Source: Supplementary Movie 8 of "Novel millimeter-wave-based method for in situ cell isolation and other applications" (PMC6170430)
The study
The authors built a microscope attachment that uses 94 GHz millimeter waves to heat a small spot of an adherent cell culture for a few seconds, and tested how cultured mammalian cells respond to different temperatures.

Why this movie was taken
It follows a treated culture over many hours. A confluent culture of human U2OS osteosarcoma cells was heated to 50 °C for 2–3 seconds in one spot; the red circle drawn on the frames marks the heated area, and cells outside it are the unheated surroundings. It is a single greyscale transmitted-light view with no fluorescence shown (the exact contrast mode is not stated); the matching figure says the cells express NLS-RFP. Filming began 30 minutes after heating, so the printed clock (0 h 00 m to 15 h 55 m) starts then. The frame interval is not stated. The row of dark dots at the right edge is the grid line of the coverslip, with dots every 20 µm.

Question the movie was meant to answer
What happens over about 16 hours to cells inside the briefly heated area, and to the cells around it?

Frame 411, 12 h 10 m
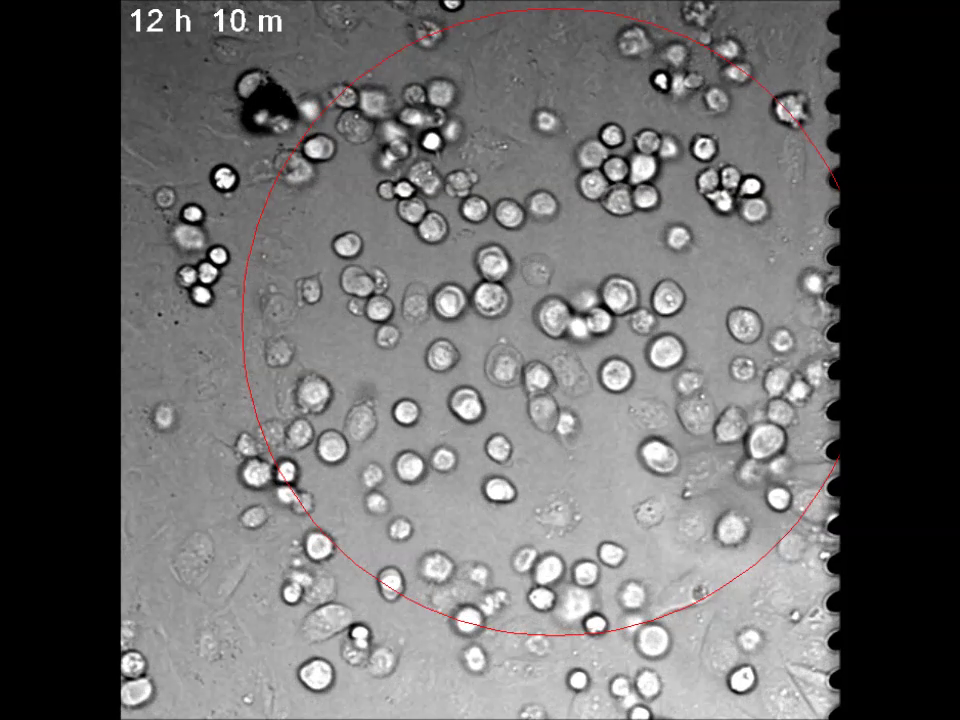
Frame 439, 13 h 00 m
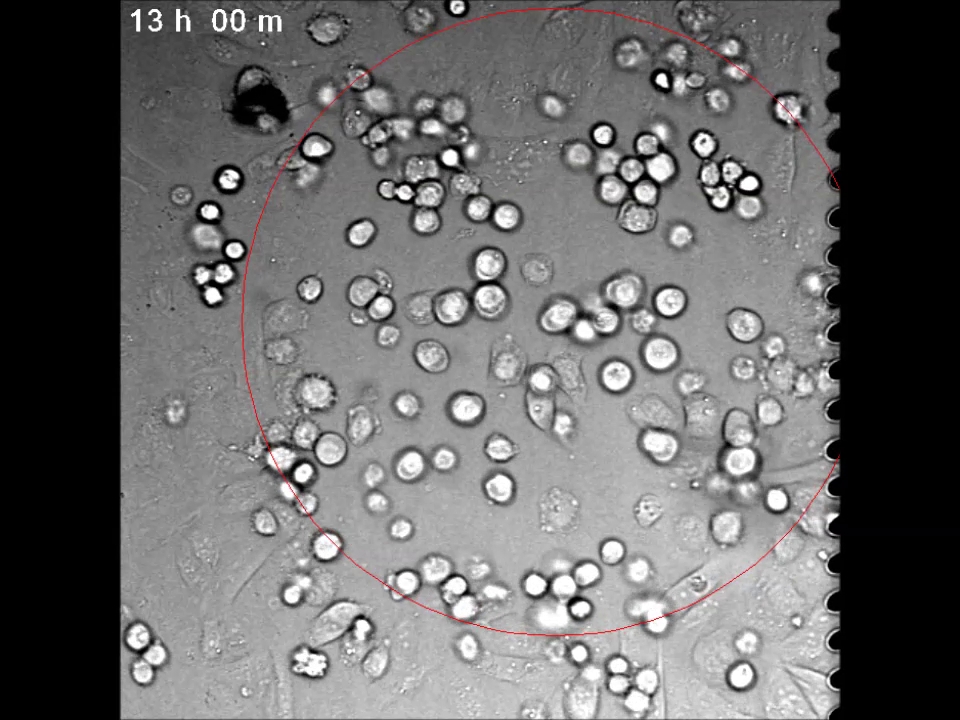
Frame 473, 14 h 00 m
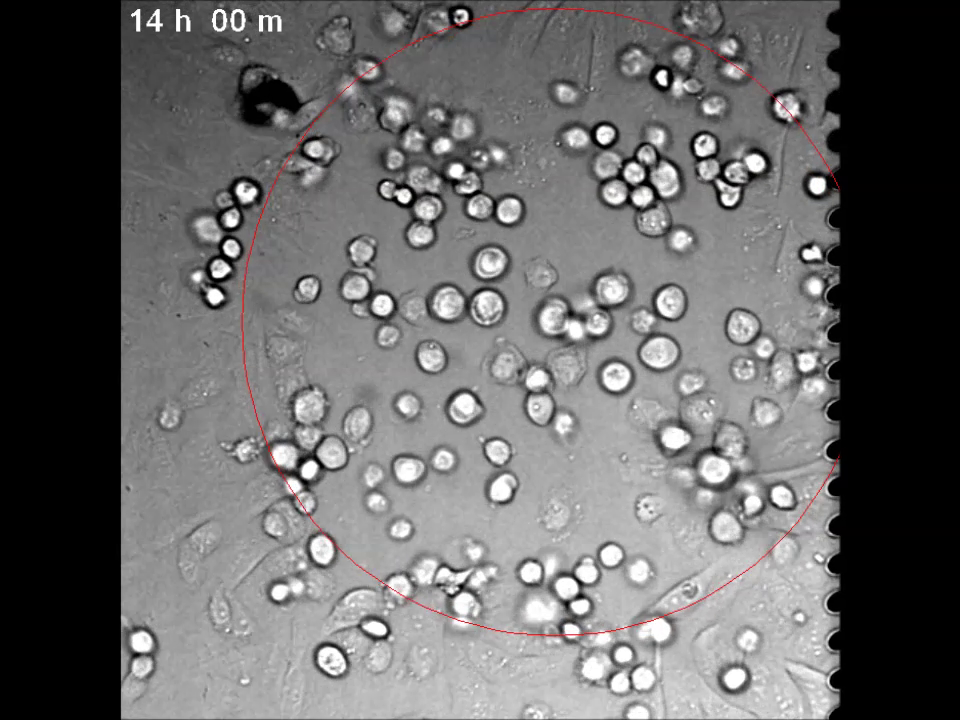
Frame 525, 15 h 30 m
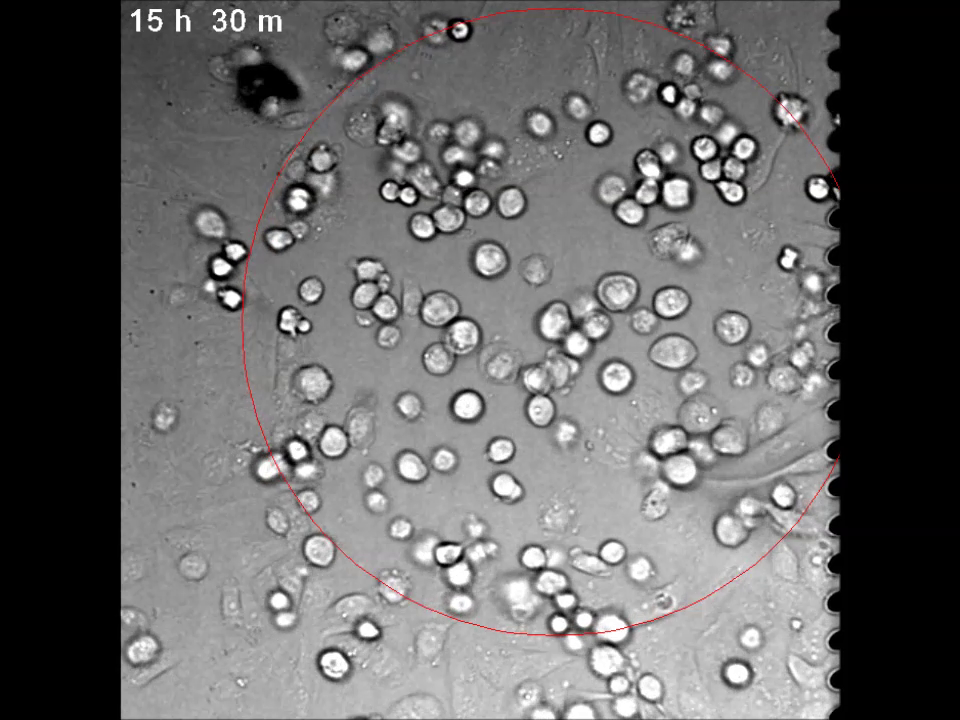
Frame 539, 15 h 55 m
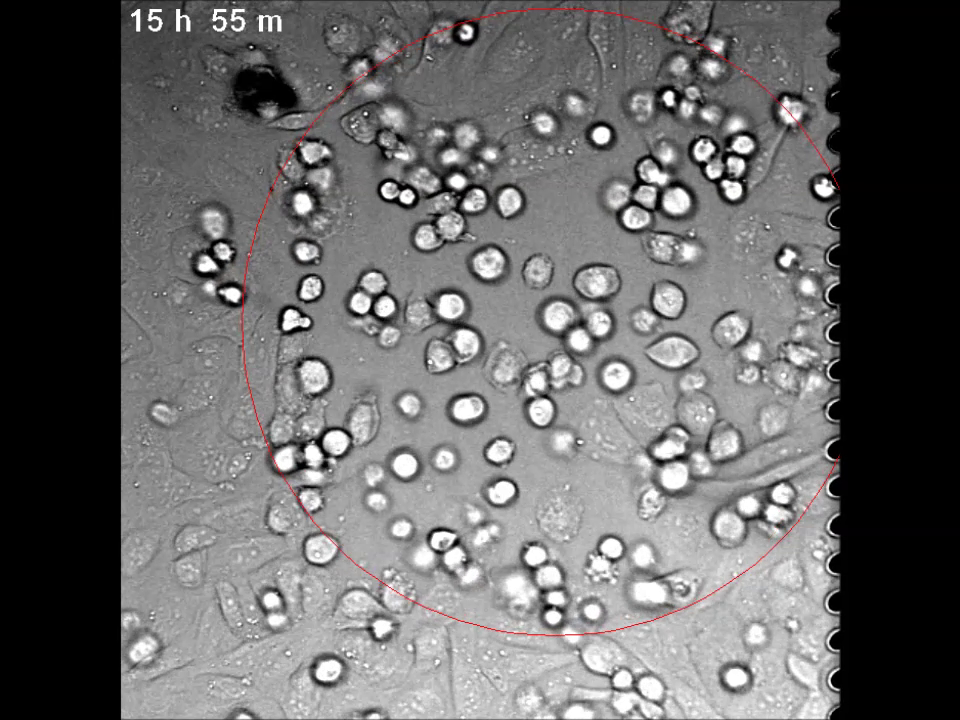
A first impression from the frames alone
A flattening cell leaves the ball cluster, meets a long-stationary presumed corpse, and the two move together. A cell at the bottom of the cluster looks flatter from about 12 h 20 m. It becomes pointed by 14 h 35 m and lies free of the cluster by about 15 h 00 m, against a small dull body. That body appears to be the remains of the cell that collapsed at about 5 h 55 m, and it had stayed nearly still for about 8 h. After contact, body and cell shift together by roughly 10 µm. This suggests a heated cell (or a thin invader) that regained traction and captured or towed a corpse. Non-professional cells are known to be able to engulf dying neighbours, but engulfment is not shown here.

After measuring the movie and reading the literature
Flattened cell shifts a corpse; capture not shown
Hours after a brief 50 °C heat pulse, one balled-up cell flattened, slid out of a clump, touched the shrunken remains of another cell, and the remains then moved about 9 micrometres; whether it was pushed, stuck or captured is untested.

What could not be tested comes first: the movie has no label, depth or corpse dye, so capture, adhesion and the heated origin of the moving cell are open. No full count of re-flattening cells was made.

The event itself, one cell and one corpse, is real. A round cell inside the heated circle collapses between two consecutive images at about 5 h 50-55 m, leaving a small dull body. It creeps a few pixels at first and is steady to about a pixel from about 10 h until 13 h 40 m. A neighbour at the clump's lower edge turns dull and textured at about 12 h, becomes angular, and is free by about 15 h. They touch at about 13 h 40-55 m, earlier than first reported. The body ends about 9 µm away; none of 68 equally long earlier windows exceeded about 3 µm, and the grid did not drift.

The link is loose. The cell moves about twice as far as the body, and step-by-step movements barely correlate, 0.14. The body lies ahead of the cell, so pushing fits better than towing. In the same window 17 of 57 linked blobs moved as far, so the displacement is ordinary for this field.

The mover is not a thin invader: it traces back to a pile of bright balls at the circle's centre. The pile already lay above the monolayer at the first frame, and identities within it are lost, so an unheated settled cell remains possible. For a heated cell: 1 of 3 neighbours inspected in place went from flat polygon to ball to lemon shape, though automatic shape measurement failed and its best match in the end-point figure looks round again. In that figure a dull cell near the expected position is red across its width and YO-PRO-1-negative, an eye match only.

The paper says heated cells never reattach. One or two cells here suggest partial, perhaps transient, spreading; most balls stay round. The temperature of any single cell is unknown.

Capture is not supported: the body remains outside the cell, and a separate YO-PRO-1-positive body in the figure may be this corpse (inference). Gathering and engulfing of corpses by other non-professional cells is published.

Verdict: observation confirmed; regained traction plausible; capture or towing not shown. A test would photoconvert cells in the heated zone, follow NLS-RFP throughout, and add a corpse dye with confocal stacks.

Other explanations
About the contact:
1. Capture or early engulfment, about 10%. For: separation holds at 22-26 px late, cell outline runs along both sides of the body, spike between them. Against: the body stays outside the cell profile; no YO-PRO-1 spot on the matched cell, and a small YO-PRO-1-positive, RFP-negative body lies roughly 20-25 µm away, possibly this corpse come loose. Match by eye.
2. Passive clump rearrangement or flow, about 10%. For: 17 of 57 blobs moved as far, and step correlation is only 0.14. Against: the marked shift starts at contact, and several other bodies moved only 1-6 px.

About the cell's origin:
3. Unheated loose or floating cell that settled, about 35%. For: the parent pile lay above the monolayer at frame 1; the paper reports floating cells settling after a washout in another experiment. Against: apparently cell-wide RFP and the 1 in-place cell that also re-tapered.
4. Thin unheated invader, under 5%. The cell is followed as one outline from about frame 207.

Artefact: drift and repeated frames are excluded as causes of the shift. The brightness change near frame 527 is probably focus.

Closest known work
Nearest opened: PMC3312890 (by keyword). Astrocyte processes adhere to free-floating corpses and gather them to the cell body; engulfment proven by confocal and electron microscopy. Same: contact followed by corpse movement. Differs: healthy, non-migrating glia that pull corpses in. Left as new: only that the mover may be a heat-damaged cell, which is unproven.

PMC6170430 (source, opened by keyword): same movie; says heated cells never reattach, in tension with the partial flattening of 1 in-place cell.

PMC6695441 (opened by keyword): normal cell lines take up same-line cells killed at 56 °C for 30 min. Differs: healthy eater, static counts.

PMC6170572 (opened by keyword, a check, anastasis review): recovery from near-death; related idea only, no caspase evidence here.

PMC8124513 (not opened, abstract only): viable floating cancer cells can reattach, which favours the floater rival.

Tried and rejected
Automatic outline tracking of the cell failed (mask jumped to the clump), so centres were read by hand. Shape segmentation of the lemon cell failed (halo and neighbours included); its aspect ratios showed no rise that could be trusted and are not used, so its tapering rests on visual reading. Step-wise co-movement gave 0.14, against rigid coupling. The same displacement in 17 of 57 blobs speaks against specificity. Fig. 7b could only be matched by eye. A full count of re-flattening heated cells was not made.

